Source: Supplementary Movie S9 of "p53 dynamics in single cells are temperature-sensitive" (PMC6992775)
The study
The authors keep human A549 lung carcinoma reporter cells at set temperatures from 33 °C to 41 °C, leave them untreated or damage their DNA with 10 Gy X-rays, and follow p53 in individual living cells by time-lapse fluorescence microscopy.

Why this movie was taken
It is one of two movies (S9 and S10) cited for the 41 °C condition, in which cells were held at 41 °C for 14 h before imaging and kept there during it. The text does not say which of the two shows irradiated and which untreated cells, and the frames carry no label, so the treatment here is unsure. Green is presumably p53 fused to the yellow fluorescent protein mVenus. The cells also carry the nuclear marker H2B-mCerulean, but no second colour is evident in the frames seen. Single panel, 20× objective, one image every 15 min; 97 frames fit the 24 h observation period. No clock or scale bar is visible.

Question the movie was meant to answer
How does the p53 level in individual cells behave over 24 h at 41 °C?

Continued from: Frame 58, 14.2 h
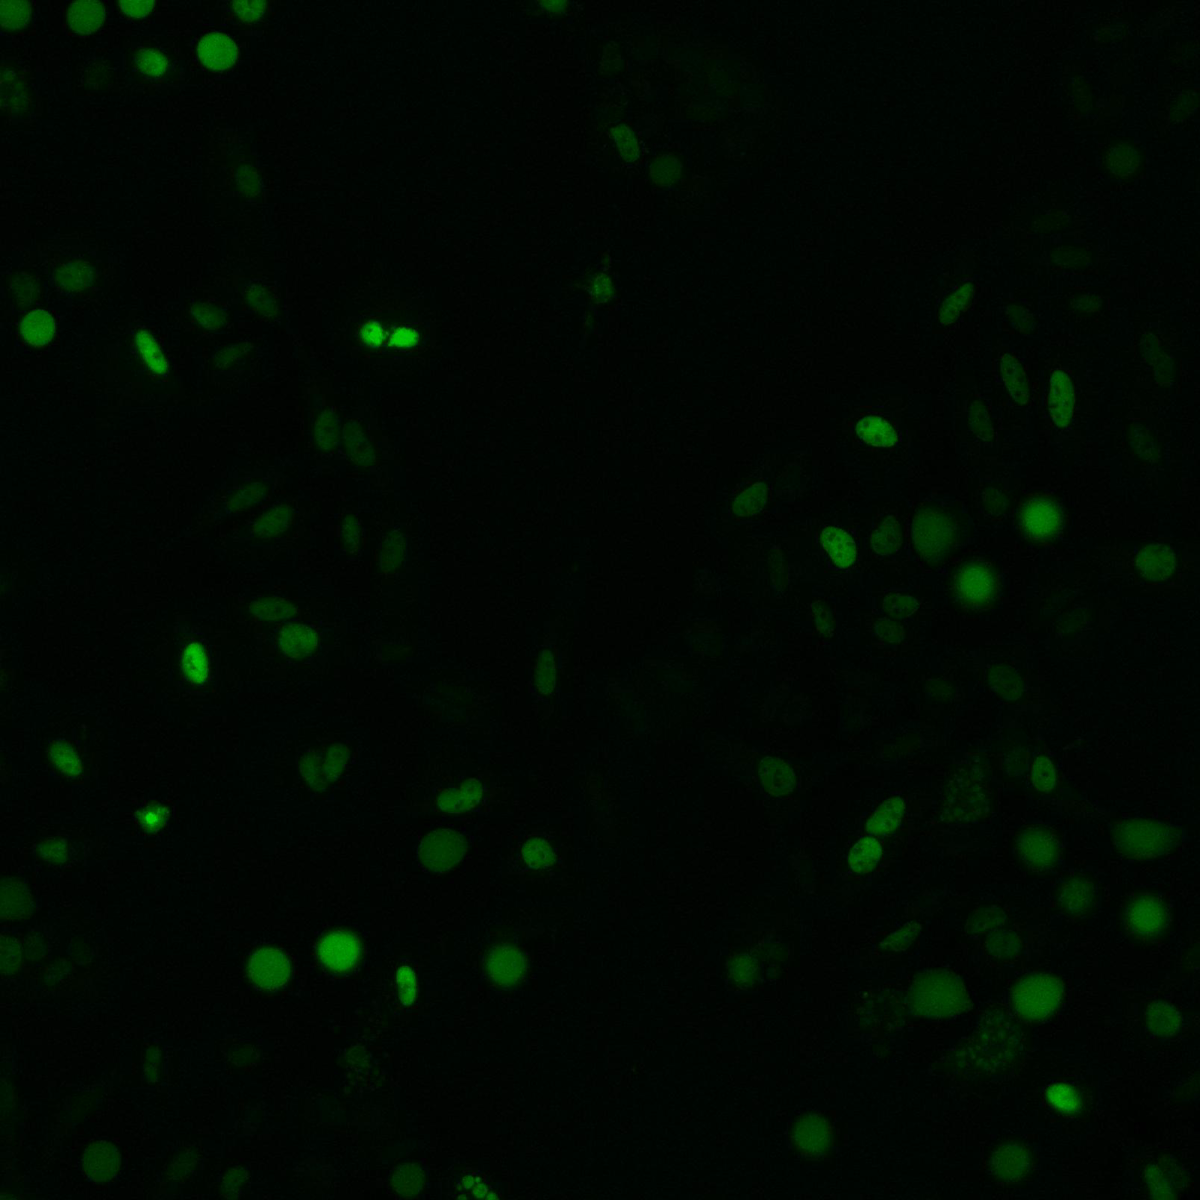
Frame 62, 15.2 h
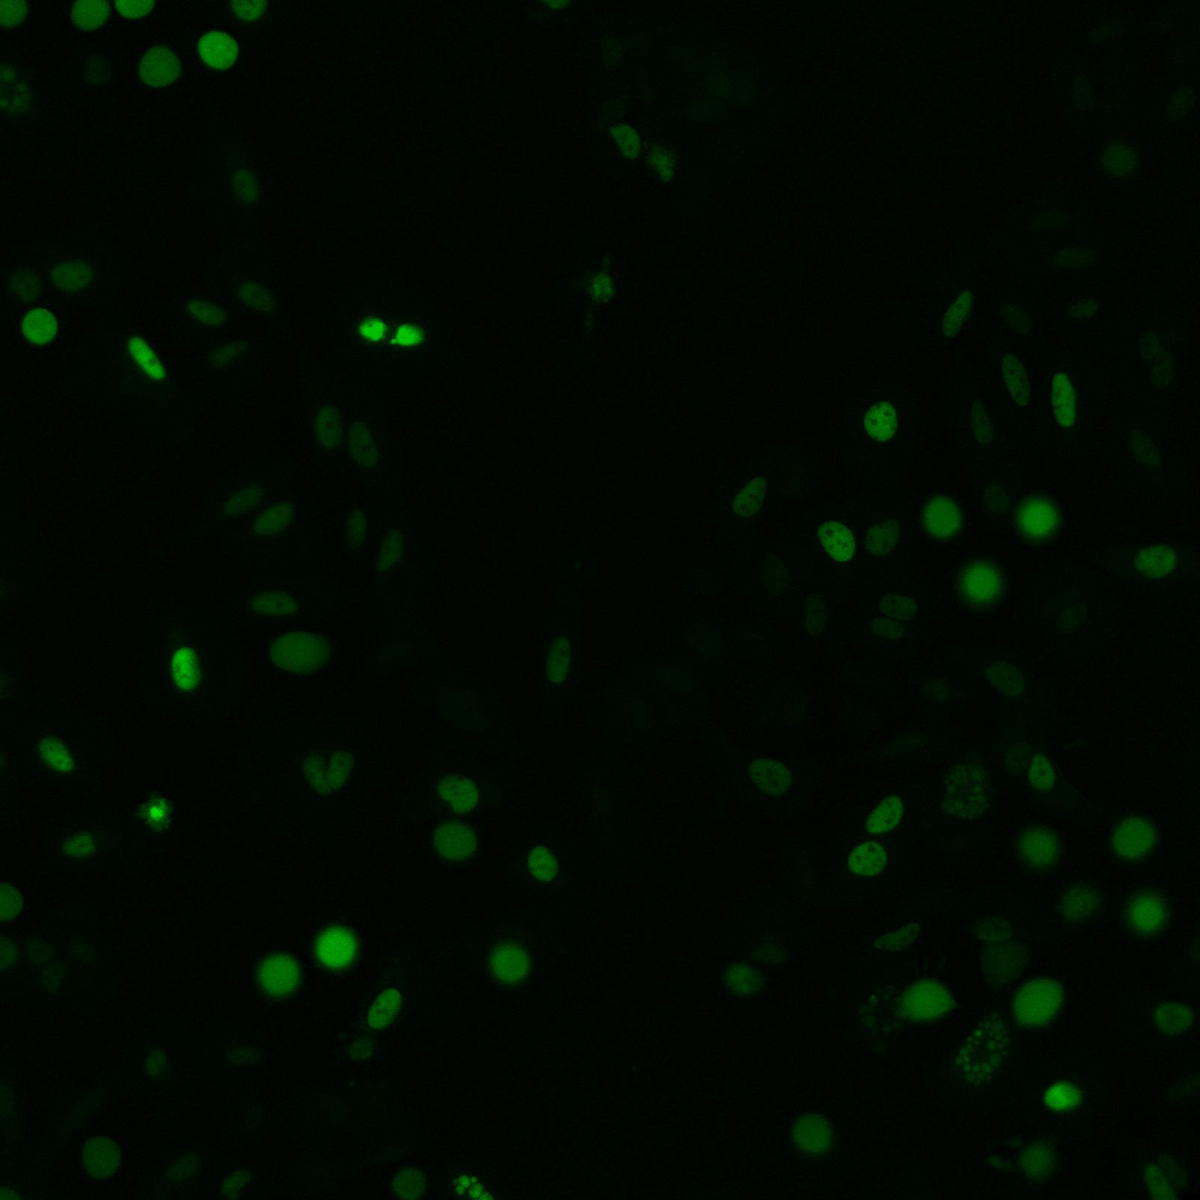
Post-mitotic p53 is now gathering into larger compartments, which strengthens the slippage and micronucleation reading of 14.2 h. In the lower right-hand island, the speckled cell's fine grains become fewer, larger and brighter by 15.2 h, and a second granular cell coarsens too. Probably micronuclei are growing as they import p53, though coalescing aggregates are possible without a chromatin signal. The fragmenting cell at the lower left instead shrinks to a small dim patch as its scattered specks fade, which supports death there.

Exit continues elsewhere. A sphere near the top spreads by 14.8 h, then shows a compact, textured, nucleus-like body. One at the lower right turns irregular at 15.0 h and leaves a dim round body with small side fragments, which fits blebbing or uneven division.

Entry persists: p53 floods a cell at the upper left by 15.0 h, and two more by 15.2 h, each within about 15 minutes. The broad entrants of 14.2 h mostly tighten into spheres. Interphase p53 changes little over this hour, but about half of the nuclei followed throughout are now at least a fifth below their own peak, which they reached at different times.

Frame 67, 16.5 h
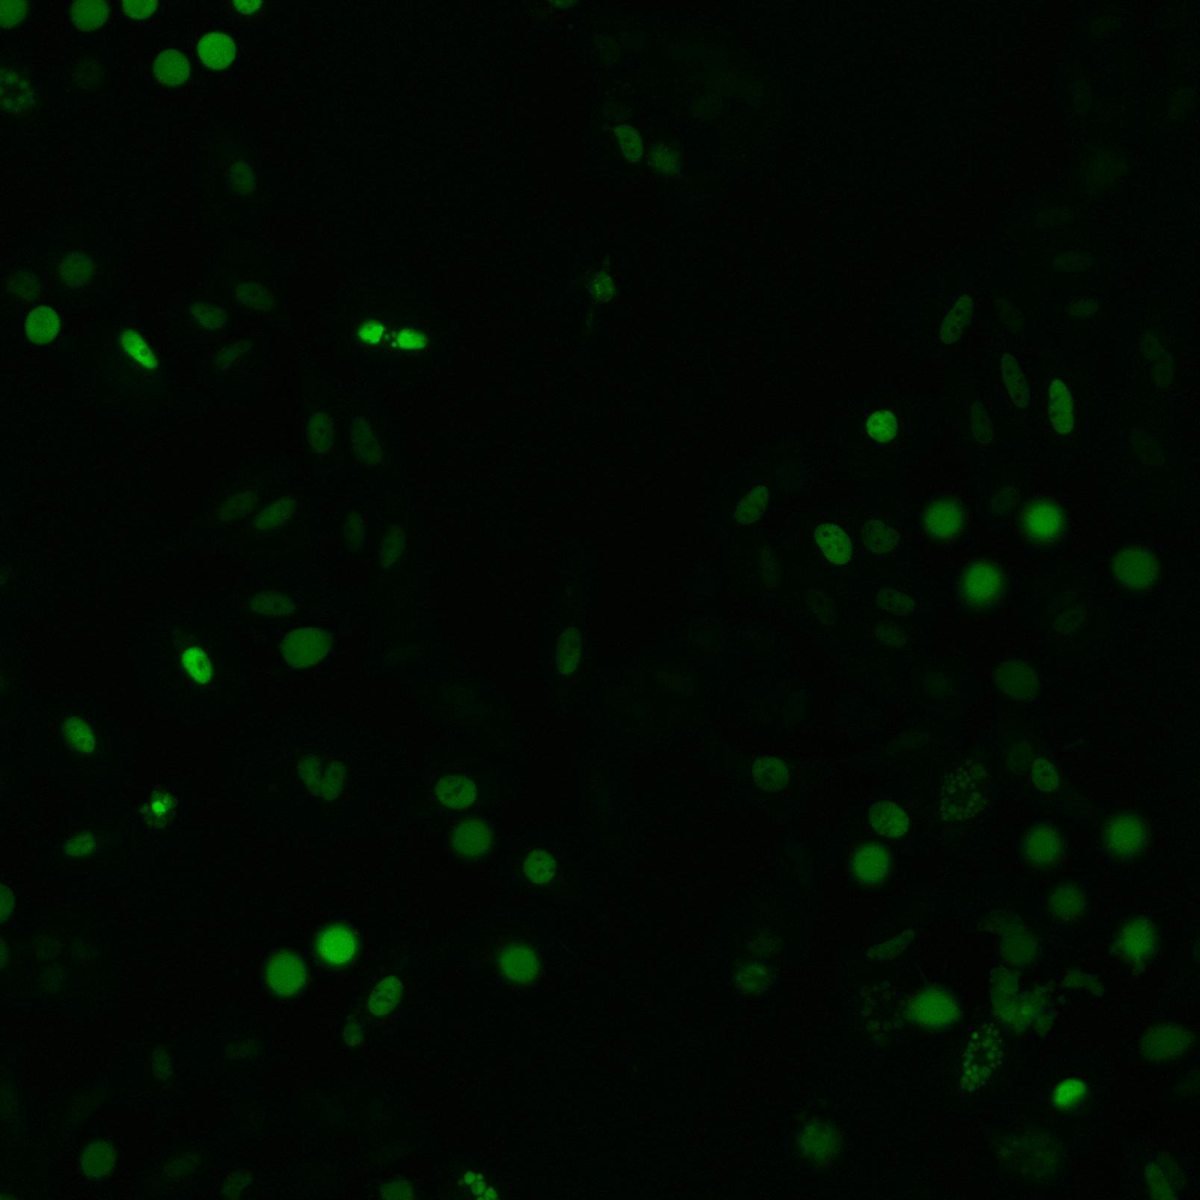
Mitotic entry and defective exit now run side by side in the right-hand islands. Two nuclei lose their p53 into broad, dim cells by 15.5 h, a third by 15.8 h and a fourth by 16.0 h; the first two then round up and brighten, again largely by compaction. G2 cells are therefore still not held back, which keeps me leaning toward untreated cells.

Exit can be violent. One swollen, evenly filled cell, which entered mitosis near 5.5 h, grows spikes at 16.2 h and is a wide scatter of lobes by 16.5 h, while two other spheres turn ragged. An arrest of almost 11 h is far beyond a normal mitosis. Such abrupt cortical blebbing fits either slippage, since an earlier blebbing cell settled and spread, or apoptosis; later frames should tell. The cell with side fragments at 15.2 h has spread into a dim, mottled patch, so slippage now looks likelier there than uneven division.

The speckled cells keep their separate p53 grains, suggesting stable micronuclei that are not fusing into one nucleus. Interphase p53 shows no shared pulse, but about a fifth of nuclei lose more than 10% in this interval while a few gain.

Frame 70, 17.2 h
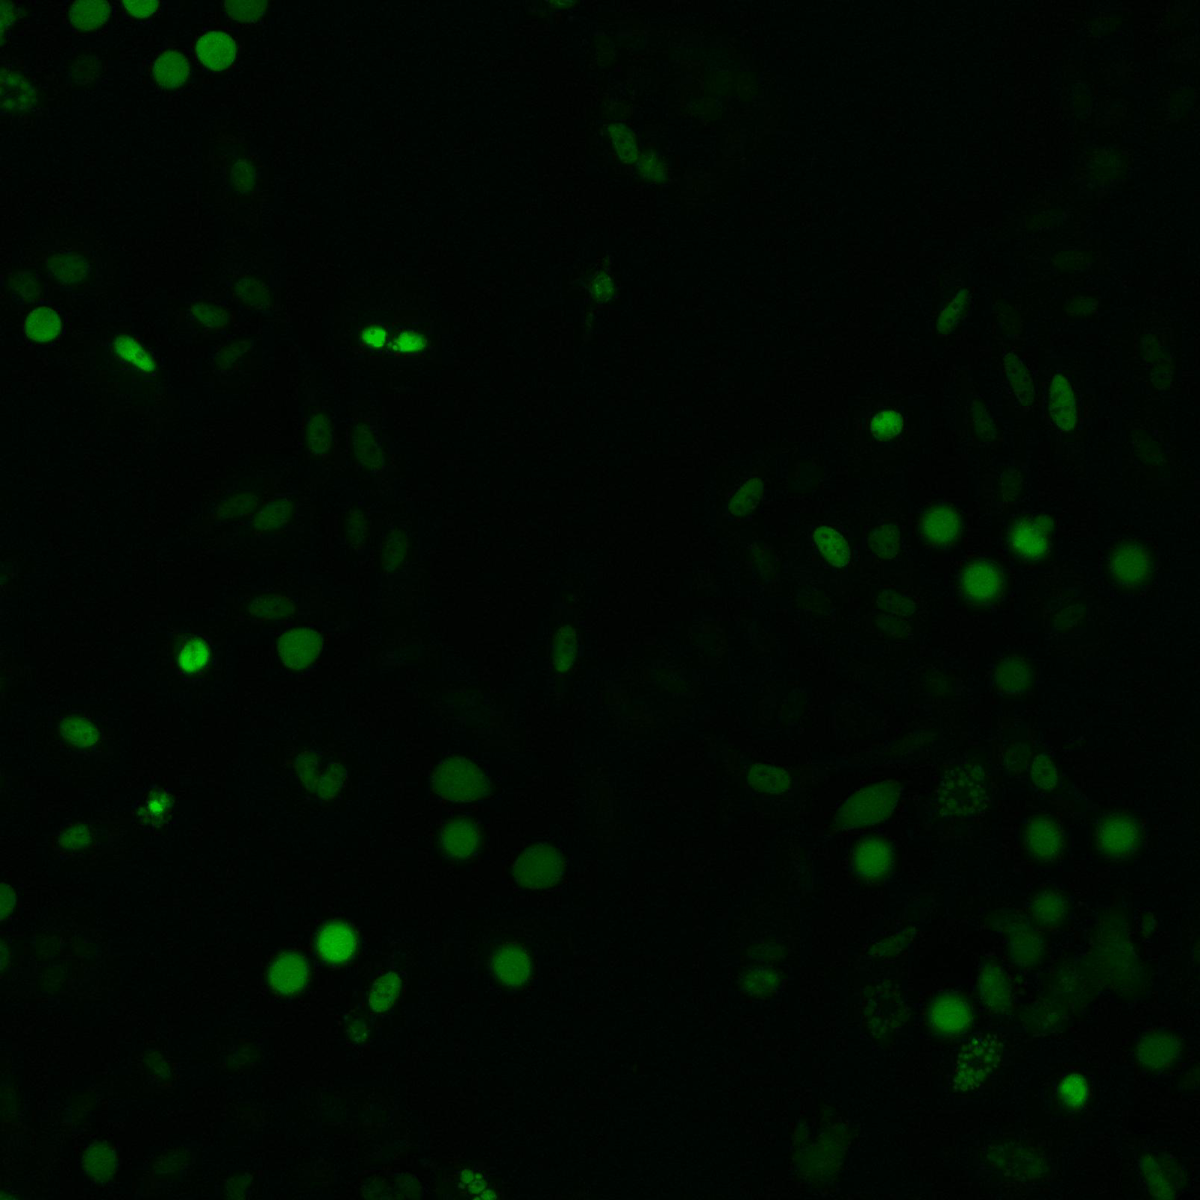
The most violent exits are settling rather than fragmenting, which answers my question at 16.5 h in favour of mitotic slippage. In the lower right-hand island, the scattered lobes merge by 16.8 h into a few flat patches beside a compact body, then dim and spread. The ragged sphere next to them becomes angular by 16.8 h and is a broad, faint sheet by 17.2 h. A sphere near the lower edge, round for about 10 h, fans out similarly. Blebbing is therefore probably a brief phase of cortical contraction as mitotic kinase activity falls, before re-adhesion. Two more spheres are just starting it.

The mottled patch below now holds a more distinct, textured p53 body, probably from renewed nuclear import. At the lower edge, one long-rounded cell blebs and gives way to two similar bodies, possibly a real division.

Entry persists: p53 floods two cells by 17.0 h and a third by 17.2 h, all from nuclei with elevated p53, so elevated p53 does not prevent mitotic entry here. Other interphase nuclei show no shared pulse; more than half of those followed throughout are now at least a fifth below their own peak, and over a third have lost more than two-fifths of it.

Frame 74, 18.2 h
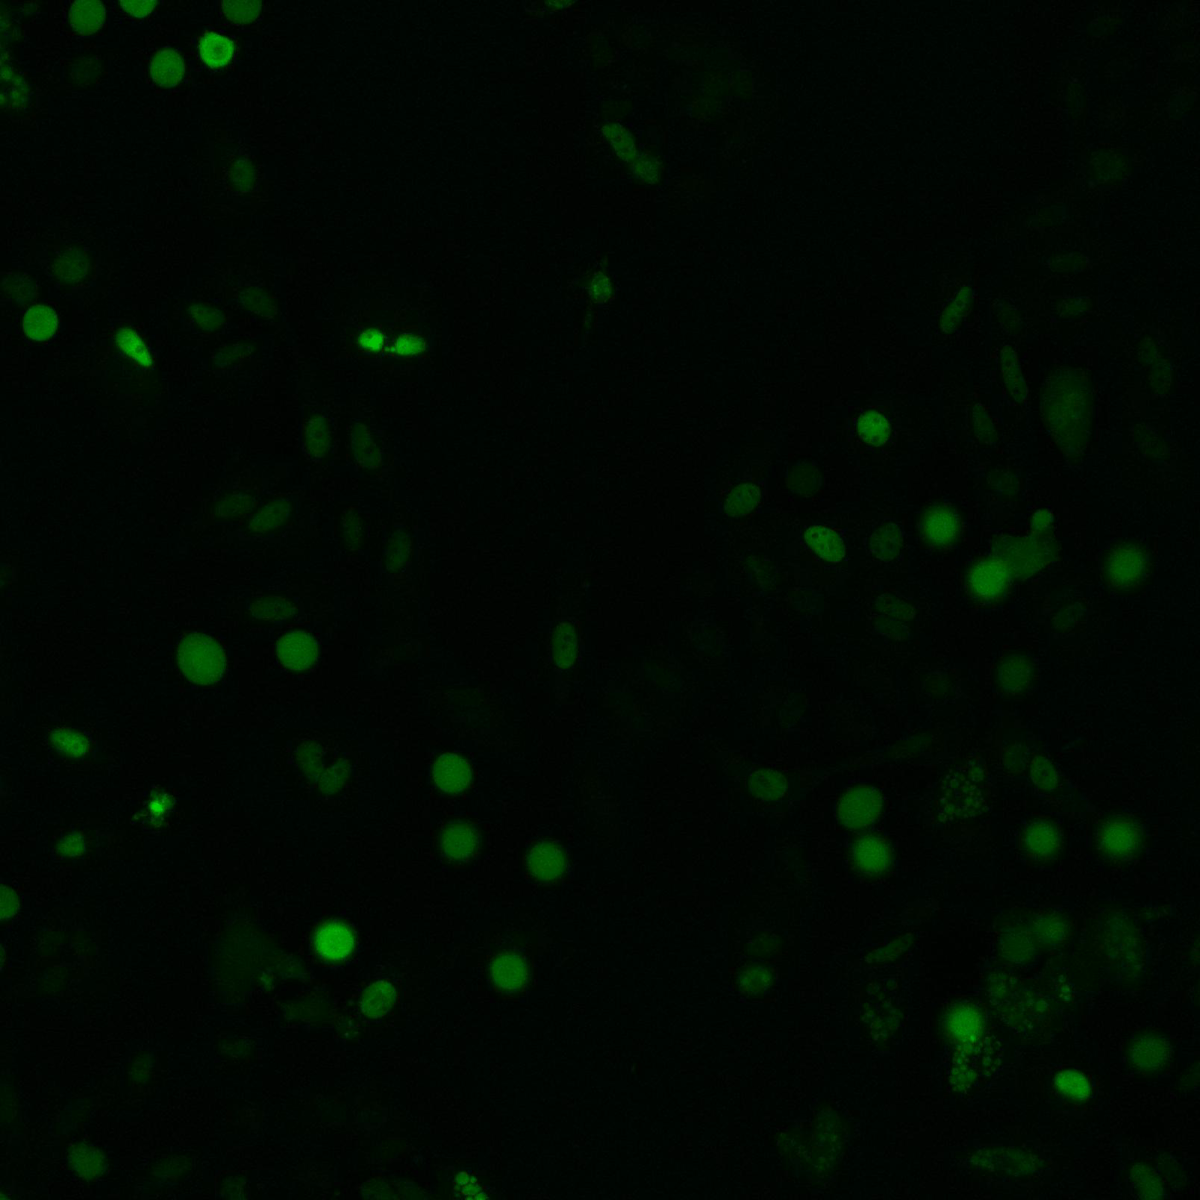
Cells leaving mitosis now show the slippage sequence more completely: cortical bursting, re-adhesion, then p53 gathering into many small compartments. In the lower-left group, one sphere, about 4.5 h after entry, puts out fine processes at 17.5 h, bursts into radiating projections by 17.8 h, and is two faint sheets with specks between them by 18.0 h. The two sheets could reflect a failed attempt at cytokinesis. The ragged sphere in the right-hand island also flattens into an angular sheet, leaving a small round bleb. Nearby, sheets formed about an hour ago turn granular, as expected if micronuclear envelopes close and import p53 within about an hour.

Mitotic entry continues even from very bright nuclei: one at the left floods its cell by 17.5 h and one at the upper right by 17.8 h. This strengthens the view that high p53 does not block entry; their dimming is probably dilution. Earlier entrants tighten into spheres.

A sphere at the upper left becomes angular with a brighter rim, either early exit or death. Most interphase nuclei change little over this hour and show no shared pulse.

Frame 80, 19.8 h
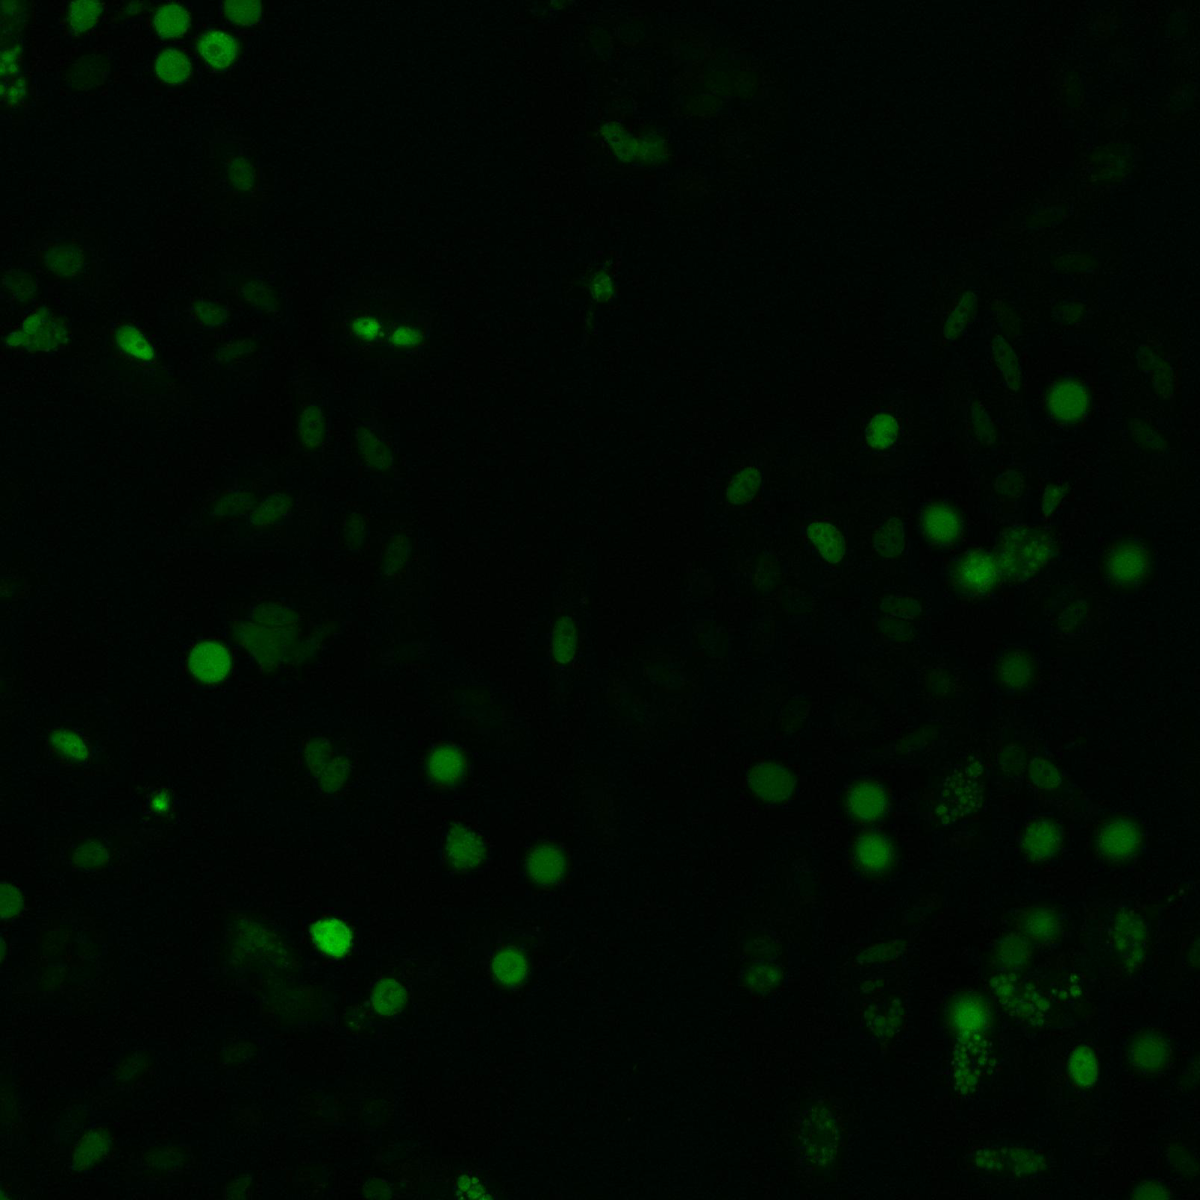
Mitotic slippage now runs through its stages in several cells, and p53 marks the rebuilding of many small compartments. In the right-hand island, the angular sheet of 18.2 h fills with rounded p53 grains by 19.8 h. One of the paired sheets at the lower left also becomes speckled, and older granular cells show larger, better-separated grains. Micronuclei importing p53 remain the best explanation, with separate envelopes probably preventing fusion, though aggregates are not excluded.

More cells are starting to leave mitosis. One lower-left sphere, about 4 h after entry, holds its shape until 19.0 h, then collapses into an angular sheet within 15 minutes. The sphere farther left bursts into lobes by 19.5 h, and two more turn ragged; these could still be dying.

Entry continues: p53 floods one right-hand cell by 18.8 h, and that cell then rounds up, as does an earlier entrant nearby. The cell with the intense core loses its projections, supporting death. Interphase p53 shows no shared pulse but keeps sinking in some nuclei: about a quarter lose more than 10% in this interval, and most of those followed throughout are now clearly below their peak.

